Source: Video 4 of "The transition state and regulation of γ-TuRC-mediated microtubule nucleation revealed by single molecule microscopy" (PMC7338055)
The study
The authors use purified proteins on functionalised glass coverslips, with no cells, and TIRF microscopy, which lights only a thin layer near the glass, to film how microtubules form from αβ-tubulin, with or without the purified nucleator γ-TuRC.

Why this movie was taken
It is the condition without γ-TuRC. Control buffer was put in the chamber instead of γ-TuRC, then bovine brain αβ-tubulin (about 5% Cy5-labelled, shown in grey) was added at about 33.5 °C. The fluorescence is tubulin only. Five panels show five tubulin concentrations: top row 7, 10.5 and 14 µM; bottom row 17.5 and 21 µM; the sixth position is empty (black). Any microtubules formed in solution can settle onto the glass. The printed clock counts seconds from the start of the reaction and runs from 90 to 449 s, about 1 s per frame. Scale bar 10 µm.

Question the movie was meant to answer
Does tubulin alone form microtubules over this time, and how does the outcome depend on tubulin concentration?

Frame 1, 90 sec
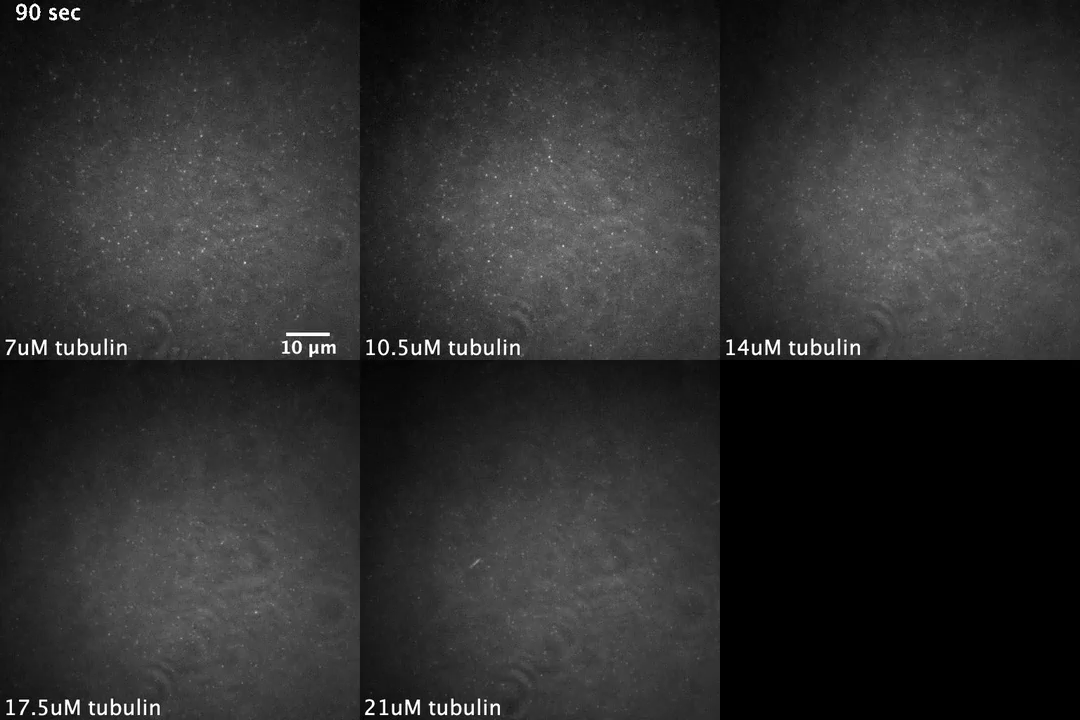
Purified αβ-tubulin is being asked to build microtubules with no template. Dimers normally bind GTP, stack head to tail into protofilaments and join side by side into a tube of usually 13 protofilaments. From other work, elongating an existing end is easy above a few micromolar tubulin, but starting one is hard: small oligomers lack enough lateral contacts and fall apart before they reach a stable nucleus. Because several dimers must come together, spontaneous nucleation rises steeply with concentration. In cells γ-TuRC bypasses this barrier with a ring of γ-tubulin; here it is left out, so the five concentrations measure what tubulin does alone.

At 90 s nearly all the tubulin is still unpolymerised, seen as diffuse haze from soluble labelled dimers. The scattered specks are probably dimers or small aggregates stuck to the glass; they are no evidence of nuclei, and their apparent scarcity at higher concentrations may partly reflect brighter background and display scaling. Only at 21 µM is there a clear short rod, about 2–3 µm long, with a possible second at the field's edge. A microtubule that length holds roughly 4,000 dimers, so it has already passed nucleation and elongated, probably in solution before reaching the surface. From 7 to 17.5 µM no clear filament is visible yet.

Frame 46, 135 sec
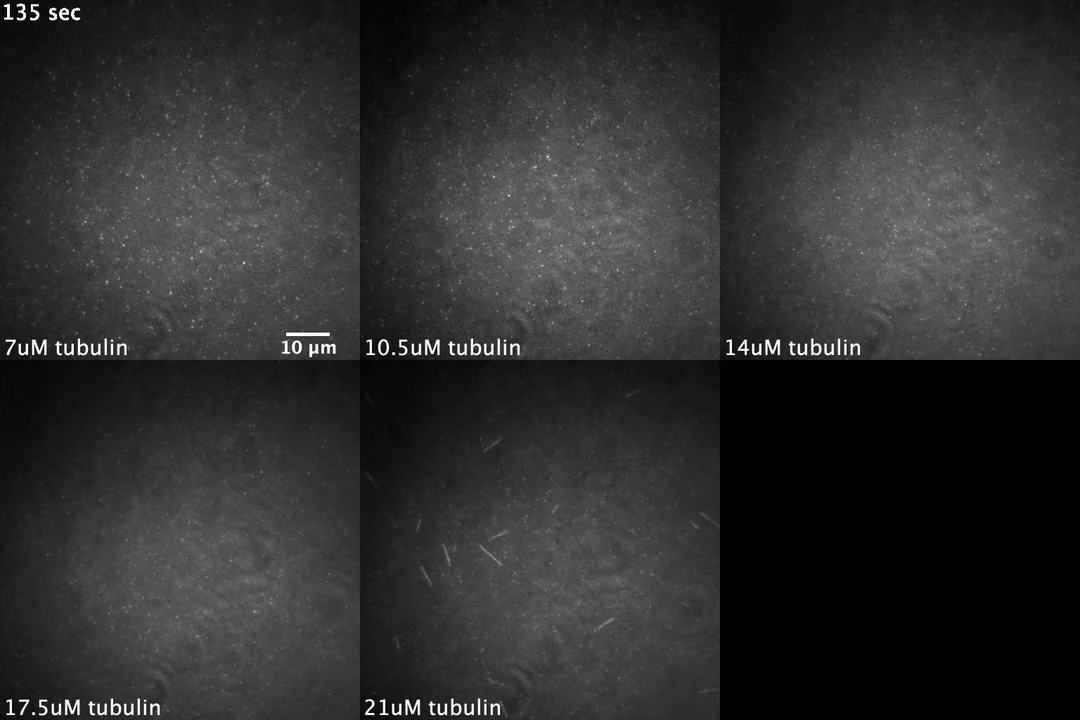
At 21 µM, tubulin has passed the nucleation barrier many times: the field goes from one clear microtubule to about a dozen, most of them 2–6 µm long. Several are already microns long when first seen. The first rod, if it is the same one throughout, lengthens from about 3 to 6 µm in 45 s, adding roughly 100 dimers per second over both ends. Growth at that rate covers only about half a micron between the moments compared, so the new arrivals must have nucleated and elongated in solution before drifting into the TIRF layer. The rod also swings through several orientations and others pivot or shift, which fits loose contact with the glass rather than an end fixed by a nucleator.

From 7 to 17.5 µM no clear filament appears. A 1.2-fold drop in tubulin therefore delays or suppresses detectable assembly, as expected if nucleation needs several dimers together, though this is one field per concentration.

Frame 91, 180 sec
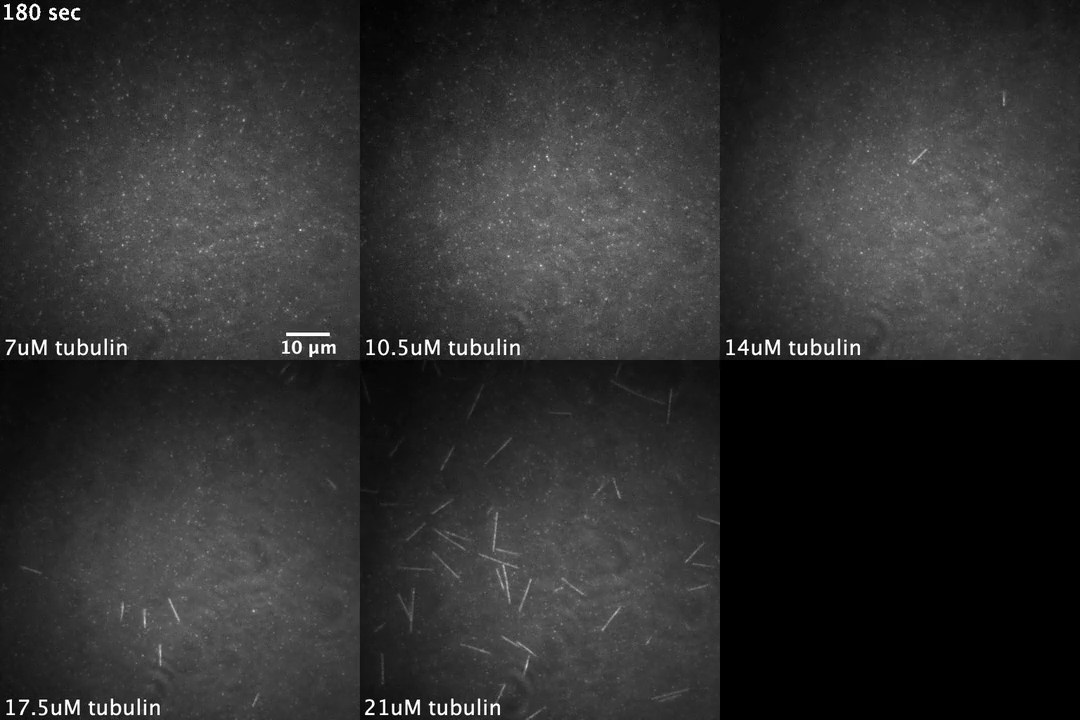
Tubulin at 17.5 and 14 µM has now also crossed the nucleation barrier, so the lower concentrations delayed detectable assembly rather than abolishing it. At 17.5 µM short filaments flicker into view from about 145 s, and eight or nine are present by 180 s. At 14 µM a microtubule already about 4 µm long appears within one second near 159 s, drops out of view after 165 s, returns near 177 s and is joined by a second at 180 s. It is probably moving in and out of the TIRF layer. The 21 µM field has roughly tripled, to about 45.

Elongation is much less selective. One trackable 21 µM microtubule lengthens from about 5.5 to 9 µm in 45 s, close to the earlier rate, so soluble tubulin is not yet limiting. Even the sparse 14 µM microtubules reach 3–5 µm. They probably nucleated a minute or more before being seen, so arrival times overstate the nucleation lag. The steep gradient in number points to rare nucleation, with 7 and 10.5 µM still showing no clear filament.

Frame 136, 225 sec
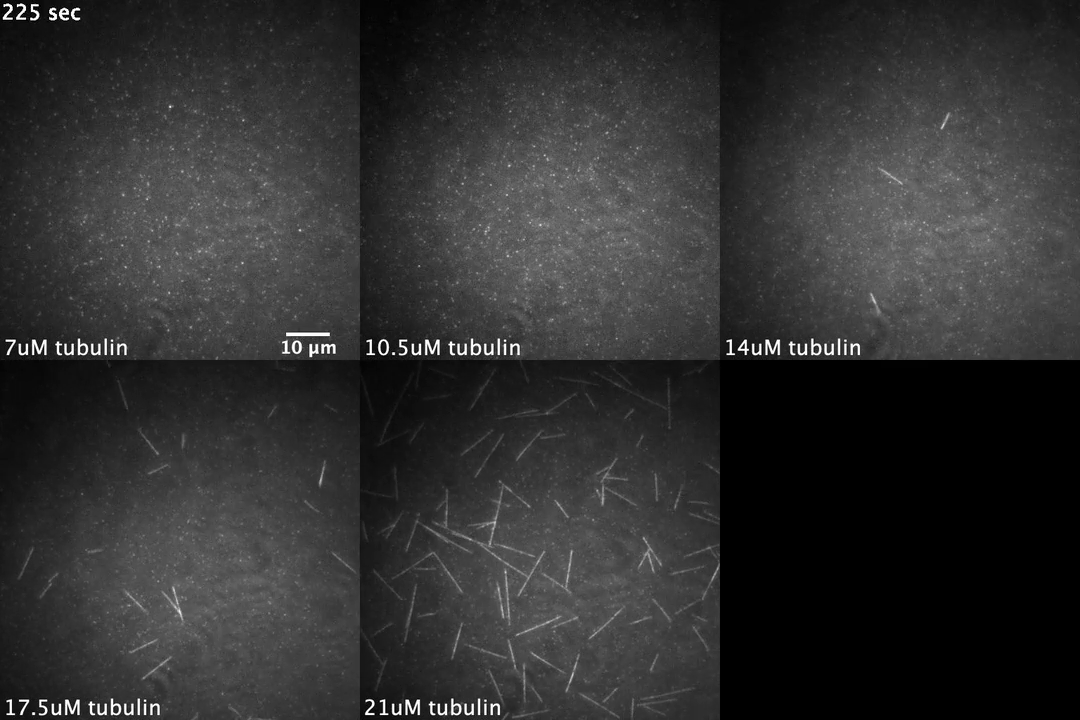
Tubulin keeps crossing the nucleation barrier, and microtubules still collect faster at higher concentration. The 21 µM field doubles to about 90, gaining more than in the previous 45 s, while 17.5 µM goes from eight or nine to about 20. Only three are visible at 14 µM, and none is clear at 7 or 10.5 µM. Across the top three concentrations, number rises roughly with the eighth power of tubulin. This suggests that several dimers must cooperate, although growth and landing also affect these small counts.

One 21 µM microtubule lengthens from about 8 to 12 µm, so elongation has not slowed. Visible polymer would use only about 1% of the tubulin in just the first micron of solution.

At 14 µM, the field empties briefly, then a microtubule reappears and swings round, supporting loose surface contact. The star-like groups at 21 µM are probably overlapping or stuck microtubules; nothing shows one branching from another.

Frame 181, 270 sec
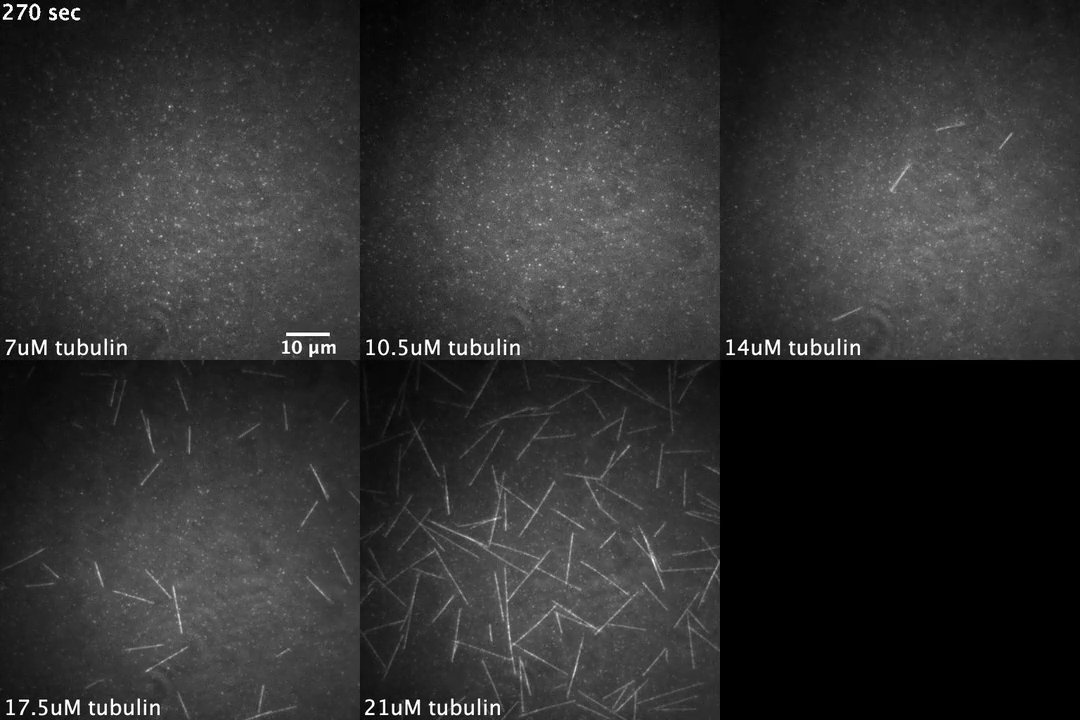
Tubulin is still nucleating without a template, but elongation is now the clearer process. At 14 µM, three microtubules can be followed while they pivot; they gain about 1.5–3 µm in 45 s, compared with roughly 3–4 µm for those tracked at 21 µM. Growth therefore changes less than twofold on average, as expected when dimers add to existing ends at a rate set by their concentration. Microtubule number instead spans about 30-fold, from four at 14 µM through nearly 35 at 17.5 µM to about 120 at 21 µM, so the difference lies mainly in making nuclei.

The 17.5 µM population grows by more than half, while 21 µM gains around 30; overlap makes that count a minimum, so slower accumulation is not established. At 21 µM, one star-like group swings into a narrow, nearly parallel cluster, supporting separate microtubules meeting rather than branching. They probably stick or jam, since no crosslinker is described.

At 7 and 10.5 µM, still no clear microtubule has appeared.

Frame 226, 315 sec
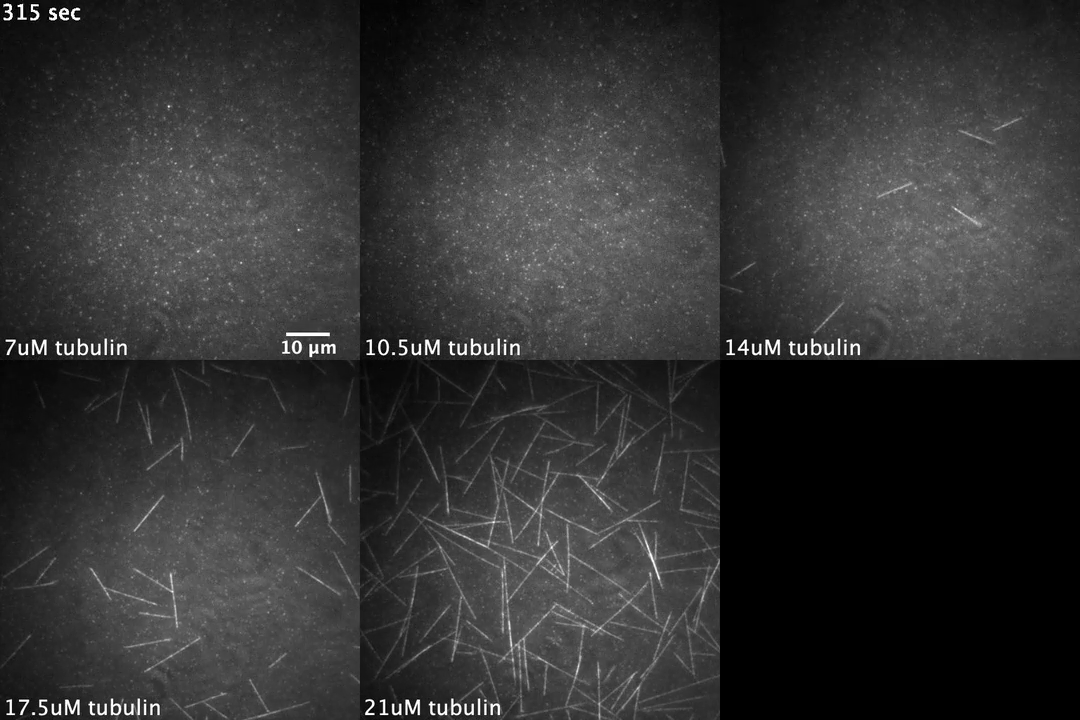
Microtubules already nucleated in solution are still reaching the glass while those present keep elongating. The clearest example is at 14 µM, where the visible population rises from four to seven or eight. One newcomer is about 6–7 µm long when it first appears, near 292 s. Its neighbours gain only about 1.5–2.5 µm in 45 s, so at that pace it nucleated two minutes or more earlier. The rise therefore partly reports old nuclei becoming visible, not a sudden burst of nucleation.

At 17.5 µM the population reaches about 45, and trackable microtubules gain about 2–3 µm, between the 14 and 21 µM rates, as expected if tip growth follows free tubulin. Two microtubules of about 8 and 6 µm also meet end to end near 280 s, swing into line within seconds and stay as one long, slightly bent filament. They could have annealed, but the join is brighter, so their tips probably overlap. None followed clearly shortens, so GTP-tubulin addition appears to dominate over catastrophe.

The 21 µM network thickens beyond reliable counting. Tubulin at 7 and 10.5 µM still produces no clear microtubule.

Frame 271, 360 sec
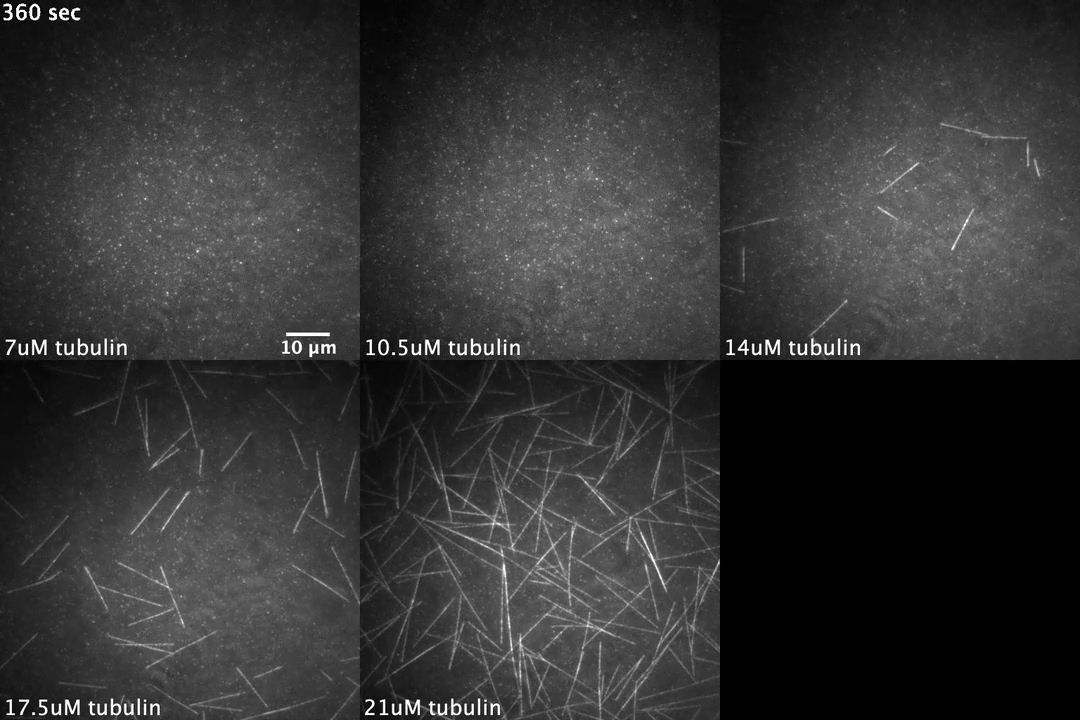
Tubulin at 14 µM is probably still making new nuclei, because several of the microtubules now reaching the glass are short. The field rises from seven or eight to about 12–13, and at least two newcomers are only about 3–4 µm long. Established neighbours gain roughly 1.5–3 µm in 45 s, so the shortest probably nucleated within the last minute or so. Breakage or part of the filament lying above the TIRF layer could also make them look short. Unlike the long newcomer at 292 s, they suggest slow, continuing nucleation.

One 14 µM microtubule swings by about a right angle while lengthening. Two others meet near their ends, but a bend at the junction gives no proof that they annealed.

At 17.5 µM, the population reaches about 50, and a well-isolated microtubule gains about 2.5–3 µm. The 21 µM network thickens, with crowding probably limiting its rotation.

No clear microtubule appears at 7 or 10.5 µM. Scaling the 14 µM count by the earlier eighth-power estimate predicts only about one at 10.5 µM, so rare nucleation alone could explain that empty field.

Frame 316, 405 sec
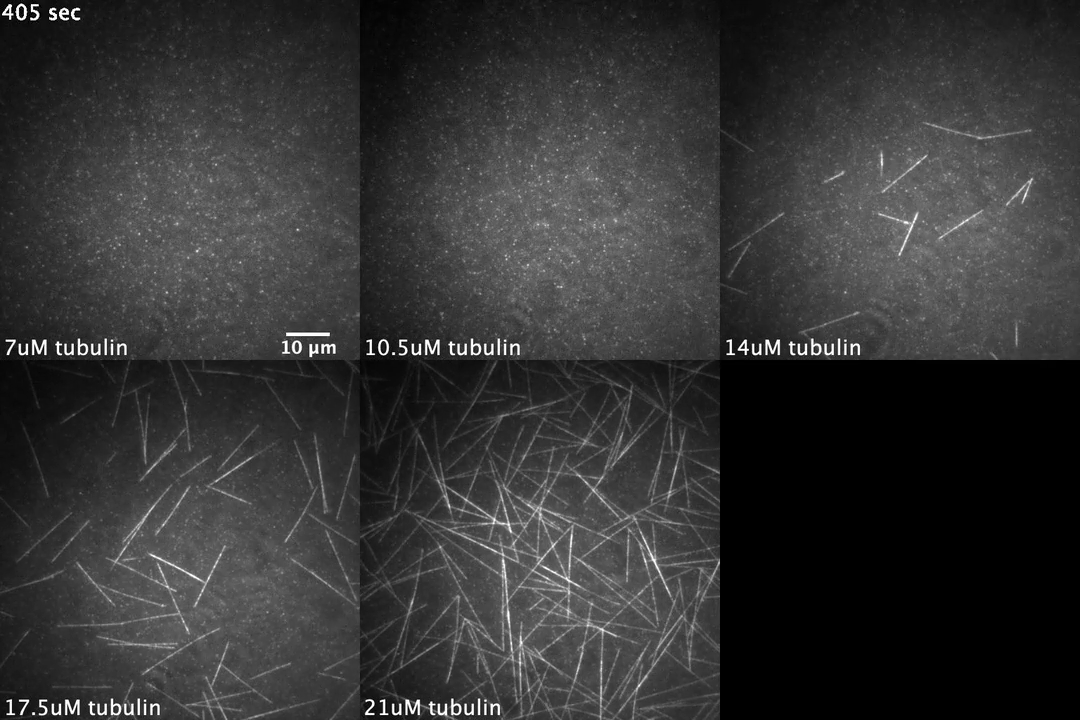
Tubulin is now delivering two sorts of newcomer to the glass: long microtubules that nucleated early and stayed out of view, and shorter, probably younger ones. At 17.5 µM, a microtubule already about 14 µm long appears within a second near 382 s, followed by another of about 13 µm near 388 s. At the 2–3 µm gained per 45 s there, they began about four minutes earlier, around when nucleation was first becoming detectable, unless annealing in solution lengthened them.

The 14 µM field likewise gains a 10 µm microtubule and one of about 4 µm, reaching roughly 16. Established neighbours still add about 2 µm, so free tubulin shows no sign of running low.

Two end-to-end contacts look more like overlap than annealing. The 14 µM pair keeps contact while its angle changes, which a continuous stiff lattice should not do. On the straightened 17.5 µM pair, a short free tip emerges at the join from about 390–400 s, as if one end were growing past its partner.

The 21 µM network thickens further; 7 and 10.5 µM still show no clear microtubule after nearly seven minutes.

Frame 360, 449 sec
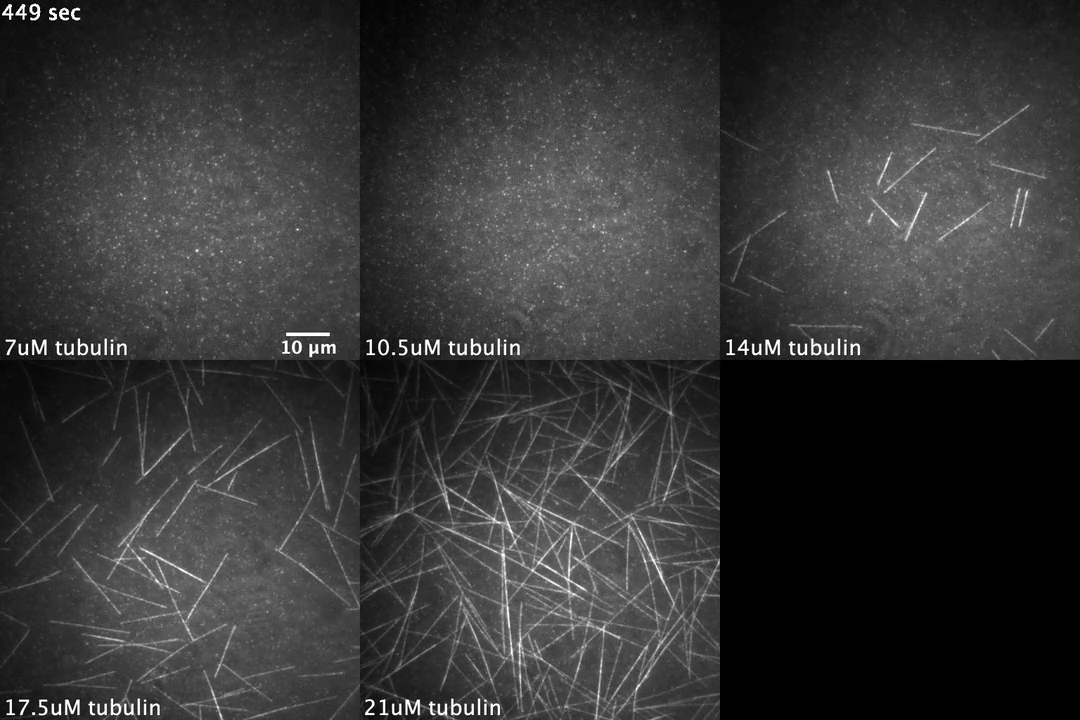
Tubulin crosses the nucleation barrier once even at 10.5 µM. A microtubule about 3.5 µm long enters that field at its edge at 429 s, pivots there and drops out of view after 444 s, probably leaving the TIRF layer. Ends should grow more slowly there than at 14 µM, so it probably nucleated more than a minute earlier. The eighth-power estimate predicts about two at 10.5 µM, so one fleeting arrival fits rare nucleation rather than a sharp cut-off. None is clear at 7 µM. In the paper's companion movies, seeds elongate at 7 µM and γ-TuRC yields microtubules at both 7 and 10.5 µM, so starting a microtubule is the bottleneck.

The 14 µM field reaches about 20, including a newcomer near 423 s that is already roughly 11 µm long and a last one of only 2–3 µm. Existing ends keep growing: the 4–5 µm newcomer seen at 405 s reaches nearly 8 µm. The 17.5 µM field now holds about 75, and the 21 µM network is denser still.

At 14 µM, a V opens into a parallel pair and the hinged pair bends sharply at crossing ends. At 17.5 µM, the free tip at the join lengthens, making a Y. Since two separate microtubules met there, it is probably a contact, not a branch.

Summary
Purified αβ-tubulin must form an unstable multi-dimer nucleus before it can elongate as a microtubule. The movie shows the products of that step, not the step itself: microtubules are already microns long when they reach the glass, often appearing within one second, so they probably nucleated in solution. At 90 s, 21 µM tubulin has one clear microtubule; the other fields show only soluble haze and specks. Microtubules appear from about 145–150 s at 17.5 µM and 159 s at 14 µM. By 270 s the fields hold about four (14 µM), nearly 35 (17.5 µM) and roughly 120 (21 µM). Those followed keep lengthening, by about 1.5–3, 2–3 and 3–4 µm per 45 s respectively, so growth varies far less than number. New arrivals are both long and short, suggesting early nuclei landing late alongside continuing nucleation. By 449 s there are about 20 at 14 µM, about 75 at 17.5 µM, and an uncountable network at 21 µM. At 10.5 µM a single microtubule of about 3.5 µm shows at the field's edge from 429 to 444 s. None is clear at 7 µM.

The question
Yes, tubulin alone forms microtubules within 449 s: readily at 17.5 and 21 µM, sparsely at 14 µM, once and briefly at 10.5 µM, and not detectably at 7 µM. Higher concentration gives earlier, more numerous and faster-growing microtubules; the 180, 270 and 449 s frames show this clearly. The late 10.5 µM microtubule argues for nucleation becoming very rare rather than stopping at a threshold, and the empty 7 µM field shows only that none was detected. The movie answers the question clearly for the trend, but only partly for a nucleation rate: there is one field per concentration, landing delays detection, and crowding hides numbers at 21 µM. It has no γ-TuRC, so it supplies the baseline. In the companion movie with γ-TuRC on the glass, microtubules form at 7 µM and many at 10.5 µM by about 270 s, so the nucleator lowers this barrier.

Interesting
1. The apparent concentration dependence weakens with time. Between 14 and 17.5 µM, number scales with roughly the eighth power at 225 s but between the fifth and sixth by 449 s. Nucleation lag, landing or undercounting could explain this, so neither value is a nucleus size. The two exponents predict about two and four microtubules at 10.5 µM; one brief arrival is compatible with both. Confidence is moderate; replicate fields and whole-depth counts at fixed times would test it.

2. No clear shortening was seen among the microtubules followed. Catastrophe may be rare at these concentrations, but few ends were trackable and brief events could be missed. Kymographs of many sparse microtubules would measure it. The companion seed movie already shows ends elongating at 7 µM, which leaves starting a microtubule as the likely bottleneck there.

3. Microtubules pivot, hinge, gather into clusters and meet end to end. At 17.5 µM, two that met near 280 s straightened into what looked like one filament, yet more than 100 s later a free tip grew from the join, making a Y. I am fairly confident these are overlaps or loose contacts rather than branches, but a newcomer landing on the join is not excluded. Two-colour microtubules and altered salt or surface passivation could separate sticking from annealing.

